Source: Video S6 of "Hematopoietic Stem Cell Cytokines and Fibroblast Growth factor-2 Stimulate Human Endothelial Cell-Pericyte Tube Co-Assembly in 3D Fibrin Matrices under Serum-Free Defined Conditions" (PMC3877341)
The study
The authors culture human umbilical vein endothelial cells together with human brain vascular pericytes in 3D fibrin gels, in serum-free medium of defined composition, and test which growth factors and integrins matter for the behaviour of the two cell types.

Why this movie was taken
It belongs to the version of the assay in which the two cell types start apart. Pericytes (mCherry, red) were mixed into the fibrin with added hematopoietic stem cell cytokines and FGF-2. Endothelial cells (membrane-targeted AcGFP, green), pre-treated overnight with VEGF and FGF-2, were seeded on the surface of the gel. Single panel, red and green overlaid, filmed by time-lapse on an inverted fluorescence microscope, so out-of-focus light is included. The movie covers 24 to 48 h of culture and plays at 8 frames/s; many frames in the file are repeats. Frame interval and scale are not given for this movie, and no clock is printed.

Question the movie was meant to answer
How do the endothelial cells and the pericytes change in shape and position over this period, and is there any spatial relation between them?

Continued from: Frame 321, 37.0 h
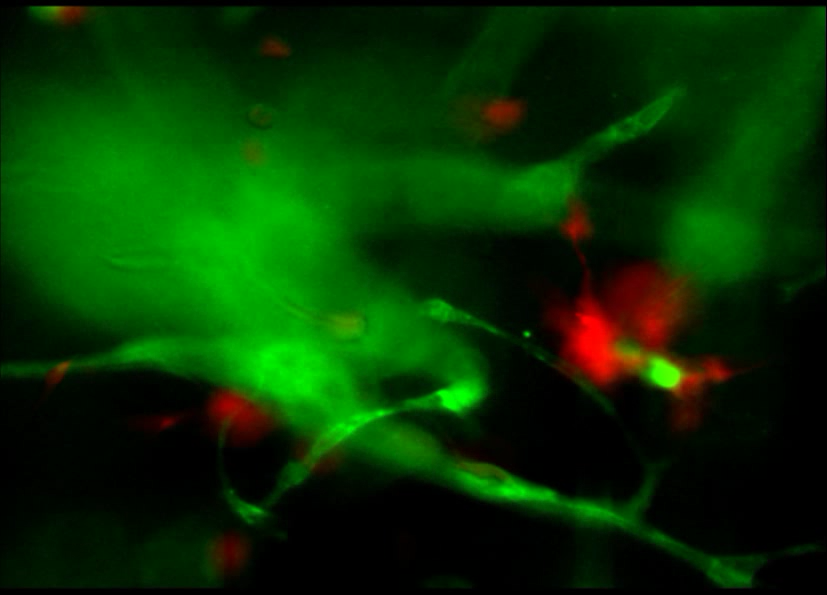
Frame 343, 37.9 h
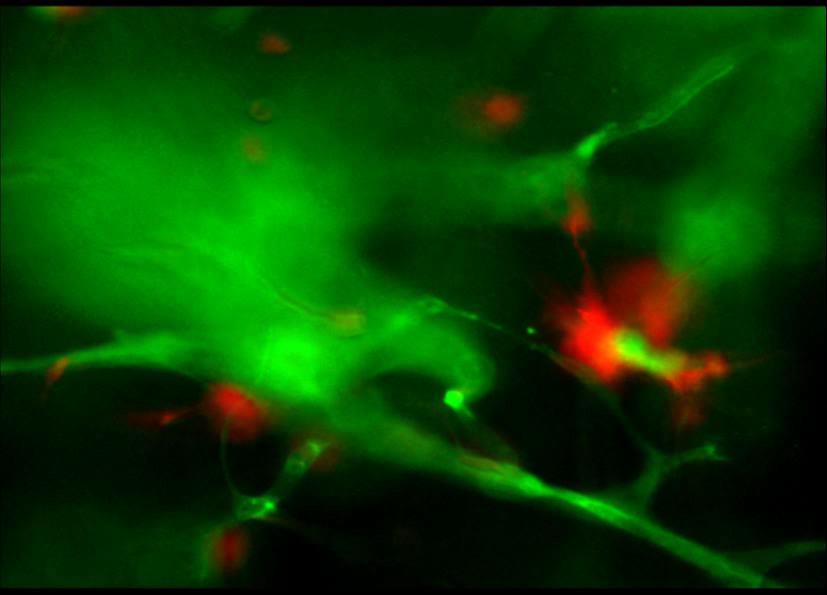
The endothelial cells again tear free at the rear, while the upper sprout turns its probe into a longer, wider process. The arc between the bridging cell and the blunt bulb thins until about 37.6 h, then parts by 37.7 h. The bulb snaps into a small bright knob and a membrane-rich segment stays beside the second dim pericyte, at the lower tube's base. Slow thinning then sudden release suggests contractility overcoming adhesion. Meanwhile the bulb fans faint processes toward the lower tube and its flanking pericyte, perhaps retraction fibres or a new attempt at contact.

The blocky cell on the clump stretches inward and shifts membrane over the pericytes, with strong marker overlap; this supports migration over death, though depth is unresolved.

The clump cell's rear knob fades while its branch on the lower tube broadens and forks, so membrane may be moving forward along the process.

The upper sprout advances with two parallel bright edges, either a lumen or simply surface membrane. At its base, the small pericyte begins to lengthen toward it, from round to about one and a half times as long as wide. Other pericytes barely move.

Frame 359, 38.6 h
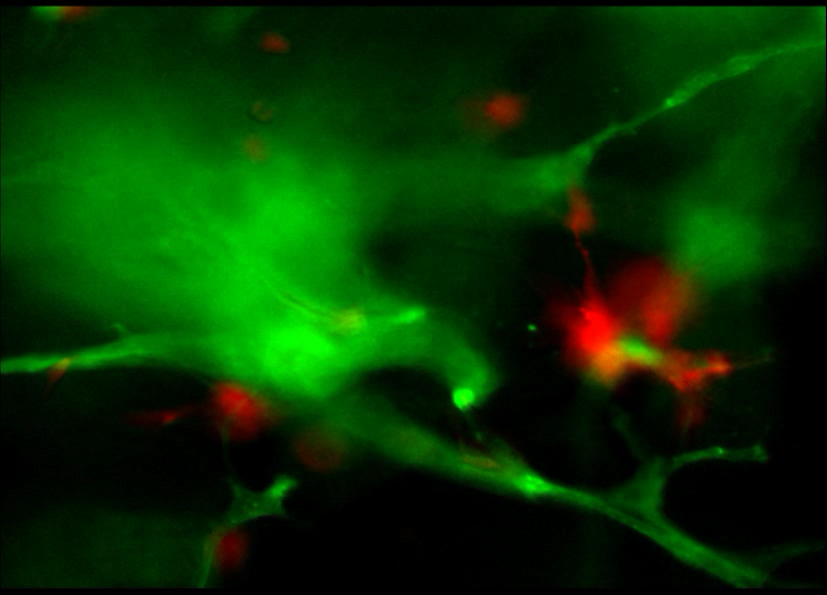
The endothelial cell that had lingered at the pericyte clump now lets go and gathers into its anchorage on the lower tube, so this pericyte contact was also temporary. The fine thread linking it to the rounded tube end holds until 38.1 h and parts by 38.2 h. The tube-side stub shrinks into a bright tip, the other end draws back past the clump, and a membrane speck stays behind. Its base on the tube broadens into a triangle and its fork lengthens away from the pericytes, probably as adhesions there outlast those at the rear.

The blunt bulb briefly extends toward the lower tube, curls, then rounds up again by 38.6 h with only a thread left, another failed link. Below the main mass, an endothelial arm withdraws from the second dim pericyte, which stays put.

The upper sprout drops a short side spike and extends beyond the field. Its base narrows, which weakens the lumen reading. The small pericyte keeps lengthening toward that base, so here a pericyte responds beside a sprout, though direct contact is unproven. The cell on the clump flattens against the pericytes, whose bodies barely move.

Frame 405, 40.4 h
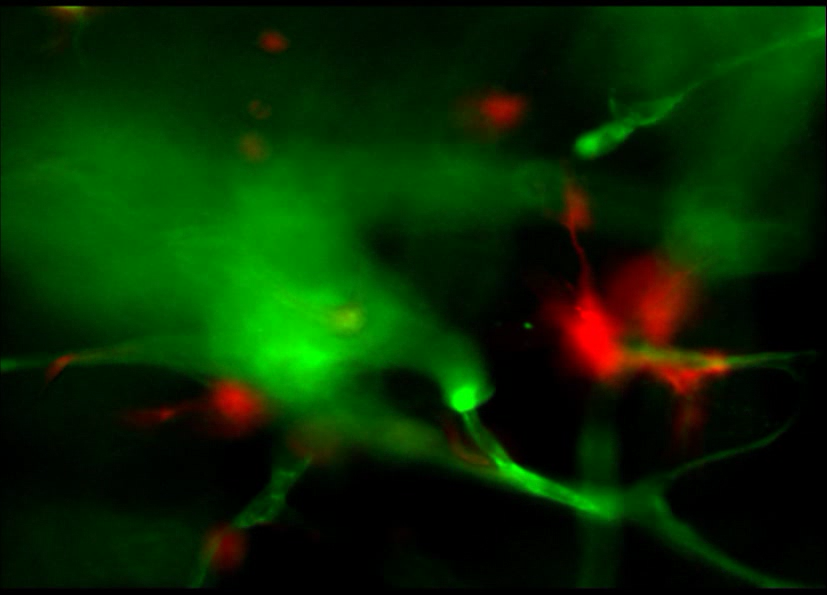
The endothelial cells now rebuild the link between the blunt bulb and the lower tube, and this one thickens instead of snapping. The bulb sends a process down from 38.9 h, touches the tube by about 39.8 h and forms a continuous, membrane-rich arm by 40.4 h, as bright membrane also lengthens along the tube. The flanking pericyte sends a curved process up beside the new arm, clear by 40.4 h, so it might steady or guide it. Anastomosis is plausible again, but a shared lumen is unproven.

Another pericyte responds too. The spindly one, oblique to its sprout until now, extends a process along the sprout toward the mass from about 39 h, nearly doubling its length by 40.4 h. Its body stays put, so this is extension along an endothelial surface, not long-range migration.

The upper sprout loses its distal end at 39.2 h, shortens, then re-extends by 39.8 h. Its base gathers into a knob and pulls free of the wide band by 40.4 h, leaving the small pericyte, so it is probably a migrating cell rather than a lasting branch.

The cell on the clump thins outward along the pericyte arm, while the lower tube's fork curves up toward its tip. Below the main mass, the arm that withdrew reaches back to its dim pericyte.

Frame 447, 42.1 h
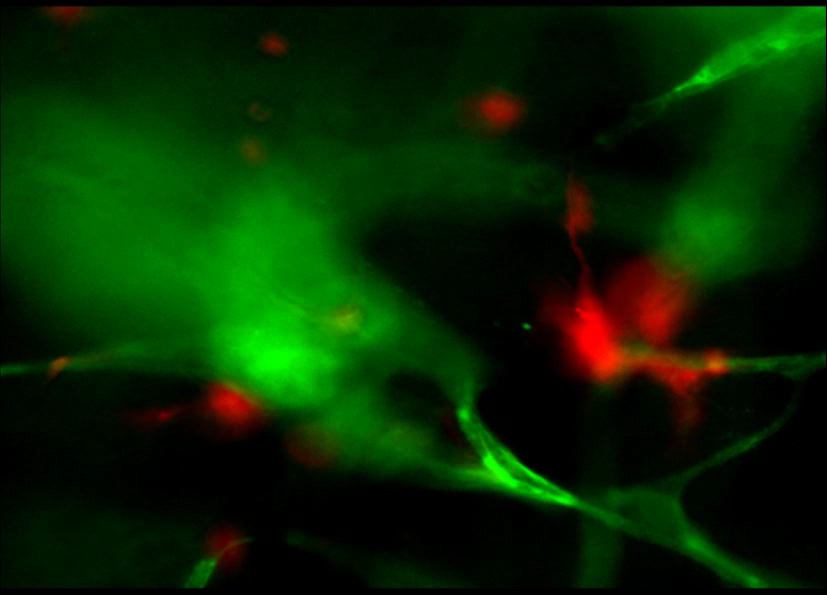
The endothelial cells now turn the rebuilt link into a broad connection, as the blunt bulb empties into it. The bulb stays a compact knob until about 41.0 h, opens into a ring by 41.3 h, then elongates; by 42.1 h only a tapered end remains and its membrane lines the arm to the lower tube. The bulb was therefore probably a contracted cell body that has now migrated along its anchored process, not a tube end. The rounded tube end behind it becomes pointed, as if under tension. Parallel bright edges fit a lumen or just surface membrane, so anastomosis remains unproven.

The upper sprout draws in its knobbed rear until 41.3 h, then sends a fine process back toward the small pericyte. The arm below the main mass lets go of its upper pericyte, shortens to the lower one by 41.3 h, and later keeps only a thin process there. The lower tube's fork base spreads into a triangle.

The flanking pericyte's curved process reaches the bulb's base by 41.3 h, running beside the migrating cell, and the spindly pericyte keeps its new process on its sprout. Pericyte bodies still barely move.

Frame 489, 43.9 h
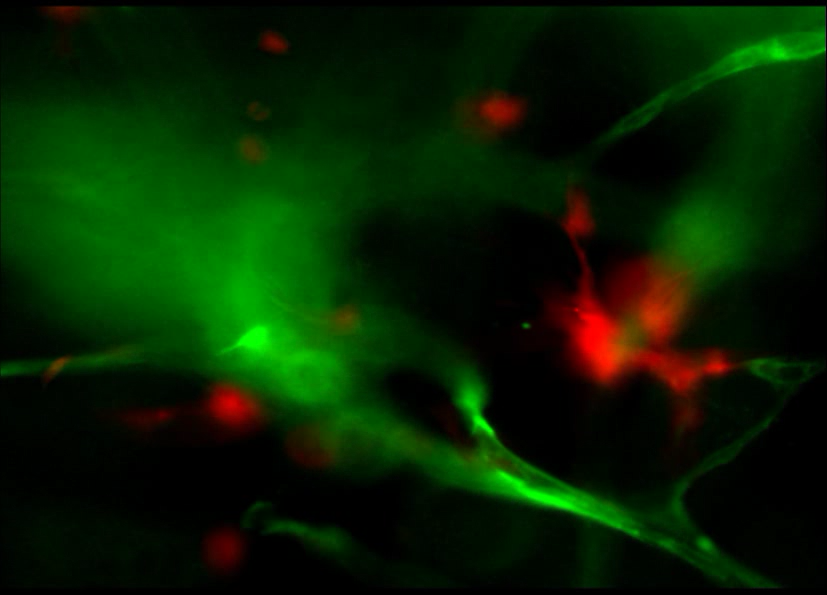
The endothelial cells keep using the new link as a migration path, now apparently in sequence. As the first cell's membrane shifts along the arm toward the lower tube, the pointed tube end gathers a knob from 42.7 h. The knob brightens until 43.6 h, then pushes a wedge into the dimming arm by 43.9 h. A follower is probably entering the track, although membrane shifting within one continuous cell could look similar. The link is proving durable, but a shared lumen remains unproven.

At the clump, the endothelial cell strips its membrane off the outer pericyte arm between about 43.0 and 43.9 h and opens into a small loop just beyond it, still joined to the lower tube's fork. The fork's base narrows to a thin stem, perhaps under tension.

The upper sprout fills its rear process and stretches almost to the small pericyte. Below the mass, one endothelial arm leaves its pericyte by 43.0 h, and a different, hooked process arrives nearby by 43.9 h. Pericytes still barely move.

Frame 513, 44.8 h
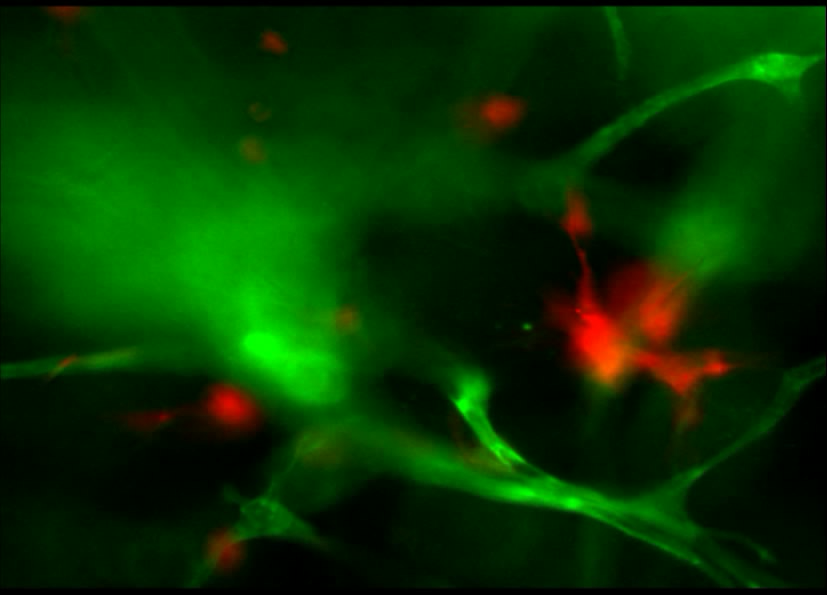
The endothelial cells move their bodies into earlier probes, and one now spans two pericytes. The hooked process below the main mass proves to be a leading edge: its cell forks beside the lower pericyte by 44.2 h, draws in a triangular body by 44.3 h, then sends a thread to the upper, dim pericyte by 44.7–44.8 h. Both pericytes stay put, so the endothelial cell makes the approach, perhaps toward secreted cues or simply along matrix; true contact remains depth-limited.

The follower fills the link to the lower tube from about 44.3 h, while the faint curved band behind it recedes, leaving a blunt rear by 44.8 h. This favours cell migration over lasting anastomosis.

Beyond the clump, the endothelial loop moves away from the bare pericyte arm and narrows into a strap running out of the field by 44.8 h, while the fork's base broadens. The upper sprout's rear reaches the small pericyte and wide band as its far end gathers into a knob. On the mass, a wedge-shaped cell retracts its tail and rounds by 44.3 h. The spindly pericyte's process along its sprout grows stronger.

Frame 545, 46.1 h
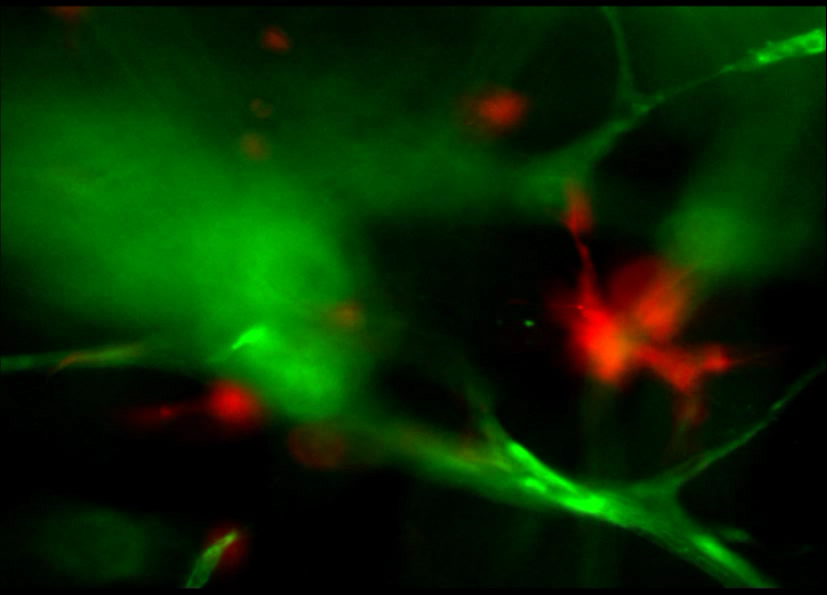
The endothelial cells finish crossing their links by pulling in their rears, so the arm to the lower tube now looks like a migration track. The follower's blunt rear brightens at 45.0 h, narrows steadily, then slides down by 46.1 h. Its membrane gathers along the tube, leaving only a faint taper. This weakens anastomosis further and corrects my view of the link as durable.

The cell spanning two pericytes releases the upper one by about 45.2 h and compacts over the lower. It trails a long side process until 45.7 h, then draws that in and moves past, leaving a tapered end overlapping the pericyte. Both pericytes stay put, so this bridging was temporary too.

The spindly pericyte behaves differently: by 46.1 h its once oblique body has narrowed and swung into line with the sprout, continuous with the process it laid along it, as expected of a pericyte settling on an endothelial surface.

A descending endothelial process meets the upper sprout by 45.0–45.3 h and forms a Y-shaped join, while the sprout's far body moves outward and stretches its connection to a thread. The new arm may be a junction or crossing. On the mass, the rounded cell sharpens into a spike from 45.7 h, probably repolarising.

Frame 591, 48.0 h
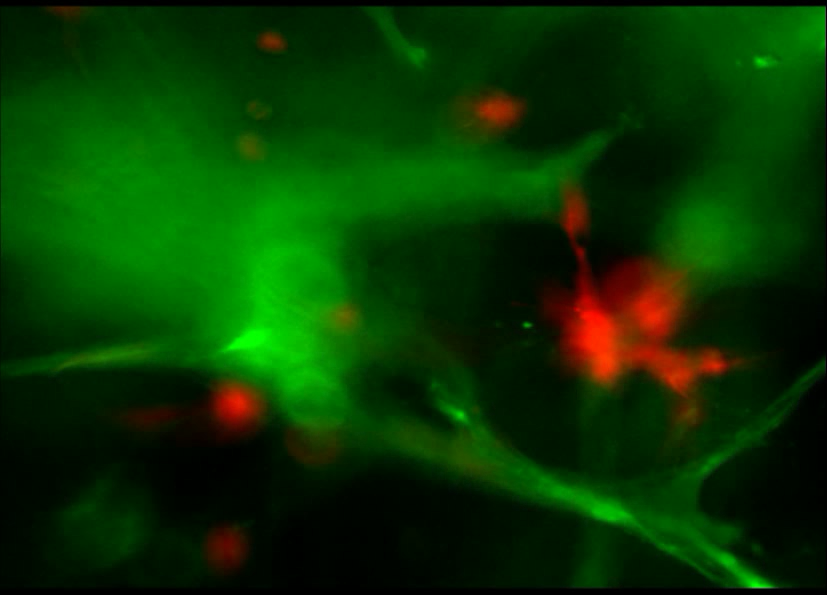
The endothelial cells end the period still making and breaking links. The Y-shaped join was temporary: the descending arm and the thread to the far body both part by about 46.7 h. The far body leaves the field, while the stump by the small pericyte shrinks to a short taper with membrane specks beyond it, probably because traction beat adhesion. The cell at the lower pericyte slides off by 46.5–46.7 h, leaving the pericyte rounded and in place.

The bright membrane on the lower tube spreads out along it, yet from 46.5 h a fine, forked process grows back up the old track toward the rounded tube end, thickening near its tip by 48.0 h. That corrects my view that the crossing was finished. At the fork, a membrane-rich patch seems to slip into the tube by 47.4 h. Ring-shaped outlines sharpen within the main mass, perhaps tube ends or lumens seen end-on, or blurred cell bodies.

Over 24 h, endothelial cells supplied most of the movement and approach. Most pericytes stayed nearly still, but three changed beside endothelial cells: the slender one slid onto the lower tube's flank, the spindly one lies stretched along its sprout, and the small one lengthened toward a sprout base. That is limited, short-range recruitment, with coverage still sparse.

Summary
Endothelial cells, primed with VEGF and FGF-2, invade pericyte-containing fibrin. They extend branched processes, probably pull on matrix adhesions, then release their rears. At 24 h they already form broad, connected bands that may contain lumens. From 24 to 31 h a leading cell changes from a short knobbed tip into a long, forked migrating cell. Other endothelial cells reach the pericyte clump by about 28.9 h, but most links there and elsewhere thin, snap and re-form through 38.6 h. The lower tube is the exception, lengthening steadily by 35.6 h and persisting. From 40.4 h endothelial cells move along a link into this tube, leave it by 46.1 h, and re-probe the same path by 48 h. Most pericyte bodies stay nearly in place, but three respond: a slender one slides onto the lower tube's flank by 31.4 h, a small one lengthens toward a sprout base from about 37.5 h, and the spindly one extends along its sprout from about 39 h and lies in line with it by 46 h.

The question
The movie answers partly. Endothelial shape and position change clearly: cells elongate, fork, round up and travel, as comparing 24.0, 29.8, 35.6 and 40.4 h shows. Pericytes change less. Several stay rounded and fixed even when endothelial cells crawl over them, and contacts at the clump are transient (28.9–43.9 h). A lasting spatial relation forms at two places: the slender pericyte moves more than half its own length to flank the lower tube, later sending a process beside the new endothelial link (40.4–41.3 h), and the spindly pericyte nearly doubles in length along its sprout. Endothelial cells therefore make most approaches, and pericytes show limited, short-range recruitment, with no clear long-range recruitment. Unresolved depth and few pericytes leave true contact and wrapping unproven.

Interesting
1. Endothelial cells reuse paths. The link to the lower tube is crossed, vacated and re-entered (40.4–48.0 h). In related cultures, MT1-MMP-dependent proteolysis leaves matrix-free tunnels that endothelial cells and pericytes later move through (PMC9441561), so such a track is plausible here; I am moderately confident. Label the fibrin, image fibres by reflection, and inhibit MT1-MMP.

2. Migrating endothelial cells leave membrane behind. A bright dot near the clump travels with one cell from about 28.8 to 35.2 h, then stays fixed from 35.6 to 48.0 h after the cell has gone. It could be retraction debris or a migrasome, a vesicle that grows on retraction fibres and then detaches (PMC5674152), perhaps carrying signals to pericytes. Its persistence is sure, its function a guess. Stain for TSPAN4 and integrins, and test uptake by pericytes.

3. Pericytes differ in response: those already spread or slender move along endothelial cells, while round ones contacted briefly stay round. Sustained contact, or prior spreading, may permit alignment. My confidence is low, with so few cells. Use confocal tracking of contact time, block PDGF-BB, PDGF-DD or endothelin-1, and stain basement membrane at the interface.

